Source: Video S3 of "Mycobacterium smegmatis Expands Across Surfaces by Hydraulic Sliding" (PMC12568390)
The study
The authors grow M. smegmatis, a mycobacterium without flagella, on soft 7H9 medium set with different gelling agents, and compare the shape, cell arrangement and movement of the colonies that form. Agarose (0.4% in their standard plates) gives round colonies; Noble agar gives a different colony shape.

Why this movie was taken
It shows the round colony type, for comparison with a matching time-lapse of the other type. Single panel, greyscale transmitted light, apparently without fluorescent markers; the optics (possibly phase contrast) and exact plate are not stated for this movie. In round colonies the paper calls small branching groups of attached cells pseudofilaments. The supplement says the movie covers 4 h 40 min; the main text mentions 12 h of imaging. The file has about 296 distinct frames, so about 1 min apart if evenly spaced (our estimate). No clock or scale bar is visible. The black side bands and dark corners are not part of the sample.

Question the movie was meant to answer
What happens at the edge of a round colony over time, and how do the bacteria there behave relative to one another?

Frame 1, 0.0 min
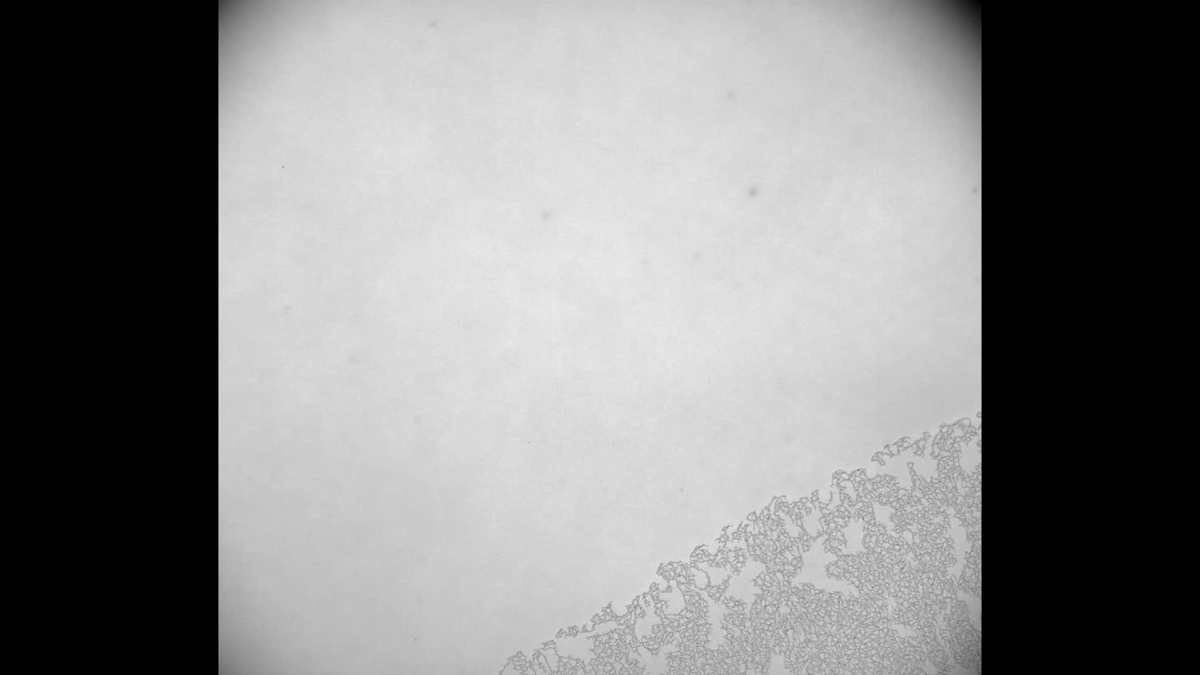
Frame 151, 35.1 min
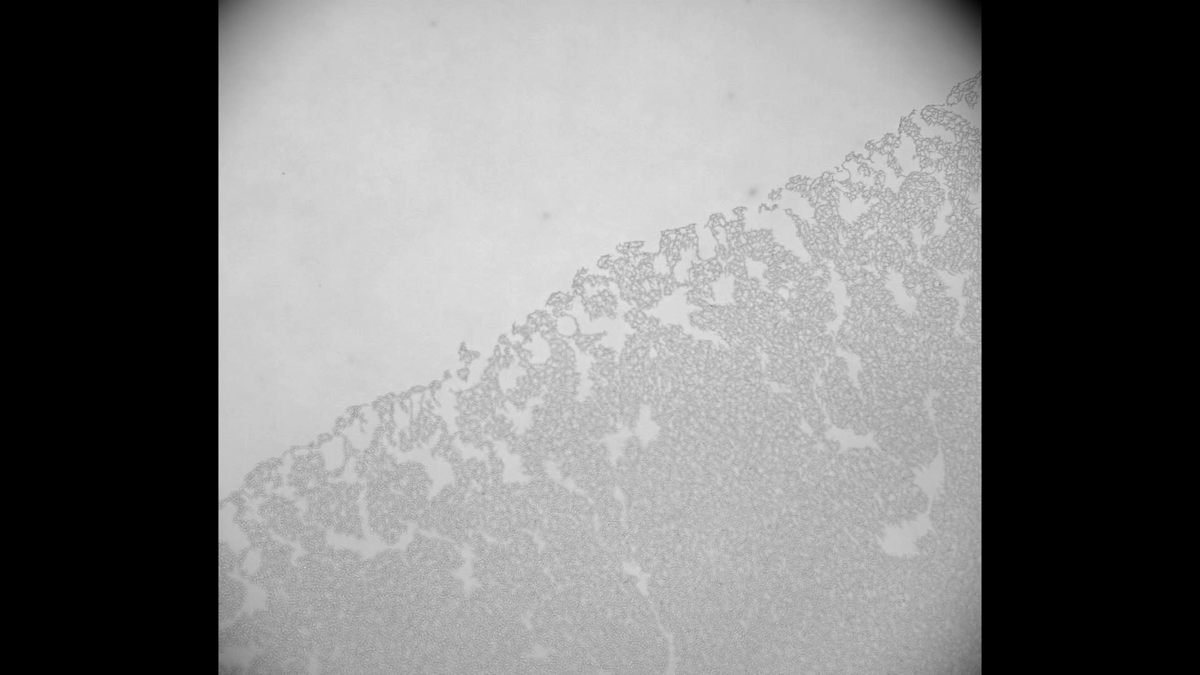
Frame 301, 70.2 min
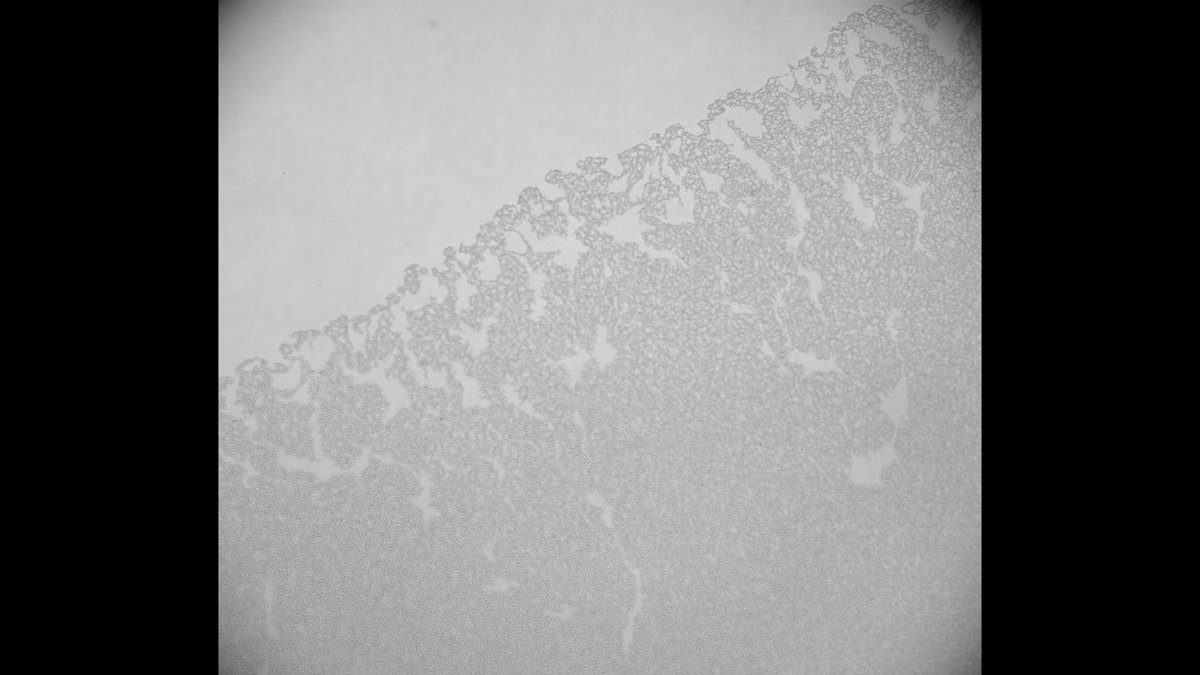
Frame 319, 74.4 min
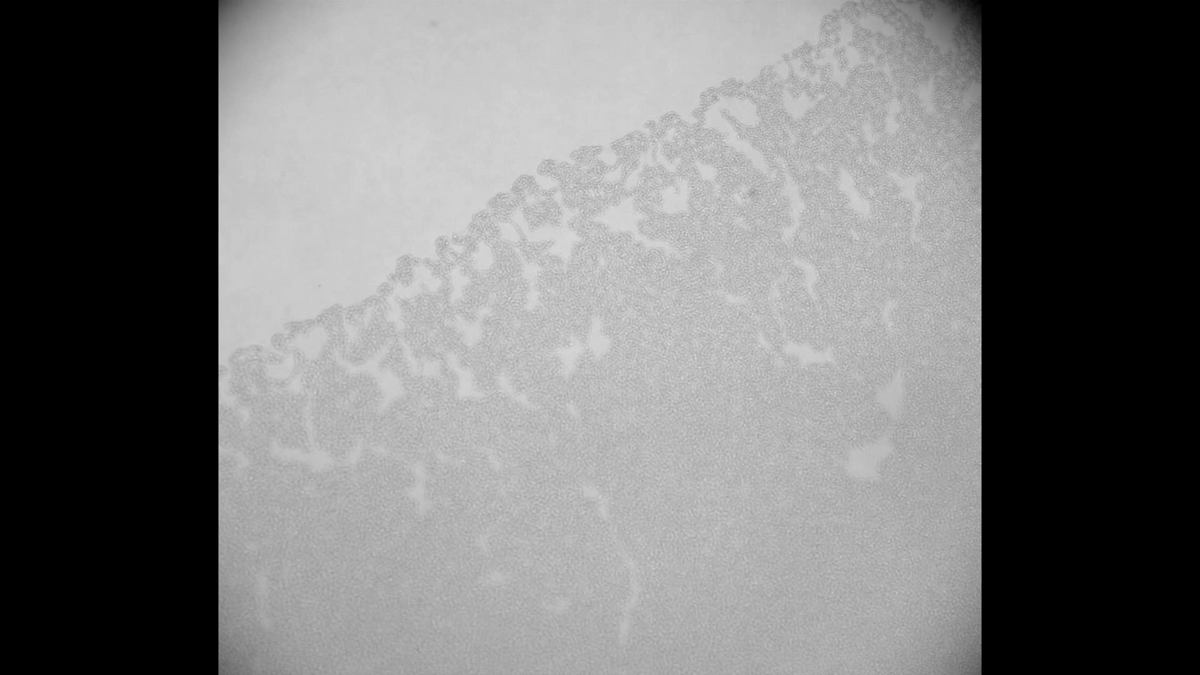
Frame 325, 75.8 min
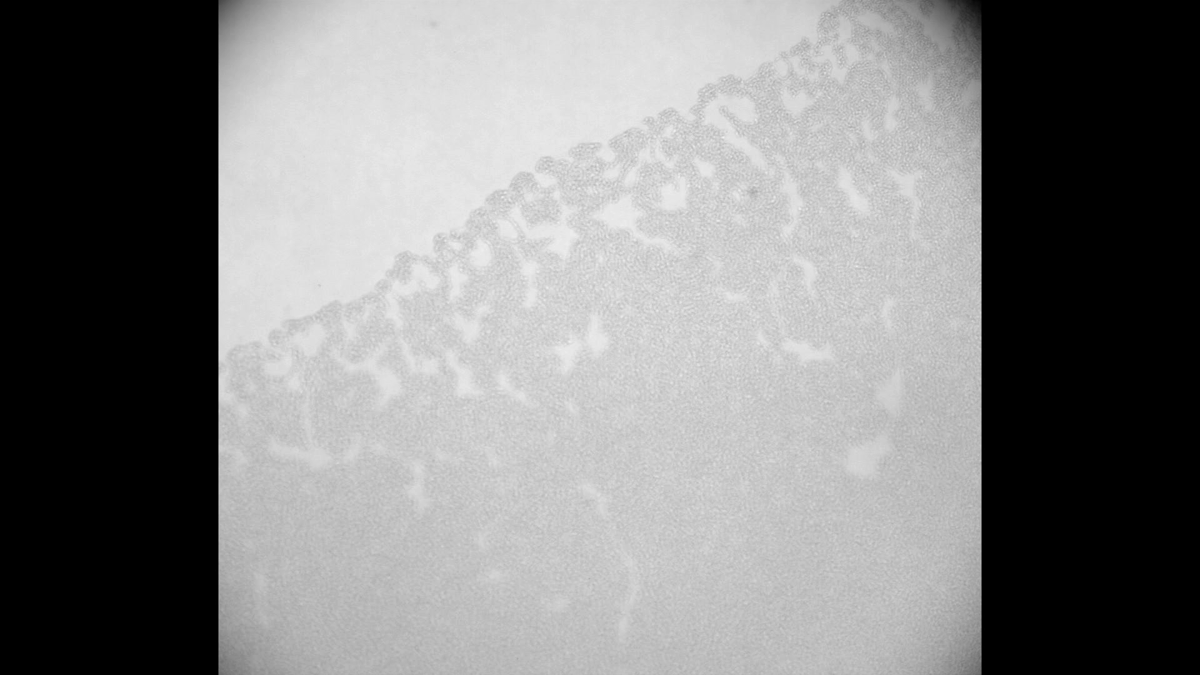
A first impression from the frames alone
Pinned edge releases suddenly, then the sheet slides fast with a decaying speed. Seen: the rim is almost still for about 16 min, then the linked sheet jumps several cell lengths in about one image interval and keeps sliding, slowing until about 48 min. The total shift is tens of cell lengths, while the visible mesh grows only several percent. Its direction is close to perpendicular to the front, which arbitrary stage drift would have no reason to follow. Known: growth-driven sliding is usually described as gradual, and front pinning occurs in other bacterial colonies. Inference: growth pressure, or water drawn from the gel, built up behind a pinned contact line and then relaxed against viscous drag. Round colonies may therefore spread partly by stick-slip, and averaged edge speeds would hide this.

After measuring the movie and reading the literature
Stuck colony edge breaks free and slides fast
In one movie of one mycobacterial colony, the edge stays stuck to the gel for about 16 minutes while one small patch creeps faster and faster, and then the whole visible sheet breaks free once and slides tens of cell lengths over gel that stays still.

First, the limits. This is one slip in one colony. There is no second round-colony movie, no time stamps and no record of humidity or handling, so cause and recurrence are untested.

A round Mycobacterium smegmatis colony is supposed to spread because growth pushes its edge steadily outwards. Here it does not move steadily. For about 16 minutes (assuming even spacing) the rim is stuck. Its slight early retreat is sample drift: five sharp specks in the bare gel drift with it while dust in the optics stays still. Before release, 10 of 11 rim segments creep only 0.2-0.5 px. The remaining one, a lobe, speeds up from image to image.

Then all 11 segments move 33-41 px in one image interval, and the sheet goes on at 30, 18 and 16 px per image. All five gel specks move a quarter of a pixel or less at the jump. The sheet therefore slid over the gel; the stage did not shift. The clearest far speck shows no large step, which argues against a long pause in recording, though one or two missing images cannot be excluded. Motion is within about three degrees of the perpendicular to the front.

The first reader's observation is right. The explanation is only partly supported. If pressure had built up slowly behind the rim, the sheet should have shortened throughout the hold. To the right of the lobe it shortens only in the last four or five images, by up to 0.8% in a step; to the left there is no clear shortening. At release both blocks stretch, by 3.5% and 2.0%, more than the visible shortening. The load was therefore stored or triggered out of view, or the rim was partly pulled by a wetting film. The decay is not one exponential, and speed later rises again to about 2 px per image before fading. With no second slip, 'stick-slip' claims too much.

The main alternative is an outside trigger. The sample was still settling until about f33, and warming or condensation after mounting could have wetted the rim. I give that nearly even odds. No film edge was visible, but a thin one could be missed.

The paper says the bacteria are pushed 'evenly' and reports no hold or jump in text, supplement text or Figures 1 and 2. The digitate movie advances continuously, but is a different colony type. The nearest paper opened describes surface tension restraining a Bacillus swarm until breached at one site. What remains new is a timed hold, local precursor and whole-front slip in a non-flagellated sheet. The original 1999 sliding paper could not be read. Replicate colonies with time stamps, gel beads and a settled stage would decide it.

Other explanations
(a) Stage, plate or gel shift. Against: 5 of 5 specks move 0.25 px or less while the rim moves 33-41 px. Under 3%.
(b) Acquisition gap making gradual motion look abrupt. For: no time stamps. Against: speck drift shows no large step, the next interval is also fast, a precursor leads into it. About 5% as full cause.
(c) External trigger after mounting (warming, condensation, drying, vibration). For: sample drift settles only by about f33, a few minutes before the precursor steepens; one event only; motion fades to the end; the supplement says vibrations must be minimised. Against: the local precursor grows over several intervals; no film edge ahead of the rim in difference images, a weak negative without a positive control. About 45%.
(d) Slip began elsewhere along the front or deeper in the colony. For: material behind the right-hand rim moves before the rim does; compression is one-sided and late. About 40%; can coexist with (c) or the main reading.
(e) Rim pulled by a wetting or surfactant film. For: net extension at release in 2 of 2 blocks, no clear compression on the left. Against: compression on the right. About 25% as a contribution.

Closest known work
Nearest: PMC4616241 (opened, passages): in Bacillus subtilis, water surface tension restrains the colony until breached at a specific site, and a stream of cells leaves. Same: restraint, then local release. Differs: flagellated swarm and tendrils, not a linked sheet; no speed or strain trace in the passages read. Left as new: a timed hold, local precursor and whole-front slip in a non-flagellated linked sheet, with the gel as reference.
PMC4850448 (opened, passages): S. aureus floats on extracted water and drifts passively in one direction; no pinned-edge jump in passages read.
PMC10783106 (opened, passages): mentions local stick-slip events of B. subtilis on rough agar; no timed front release in passages read.
PMC6513619 (abstract opening only): local pinning of bacterial fronts on patterned surfaces.
PMC6491038 (opened, keyword search without match): thin-film theory of swarms and biofilms.
PMC12632270 (opened, keyword search): swashing; no pinning text found.
PMC12568390 (source, read in full): steady pushing assumed.
Martinez et al. 1999, the original sliding paper: not located in the open collection (the id I tried is not there), unread; known only as cited in the source. It could report uneven motion.

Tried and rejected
Whole-field correlation of bare gel: dominated by fixed optical pattern, replaced by specks. Early recession of the rim: sample drift. Early strain of 0.0059: vanished with small patches. Negative divergence at the jump in a check: search-range error, corrected. General compression behind the whole rim, as in my first report: narrowed, because the left block does not show it clearly. Film edge ahead of the rim: not found, weak negative. First S4 tip track failed, redone. Near-zero steps in the slide are repeated images, removed.

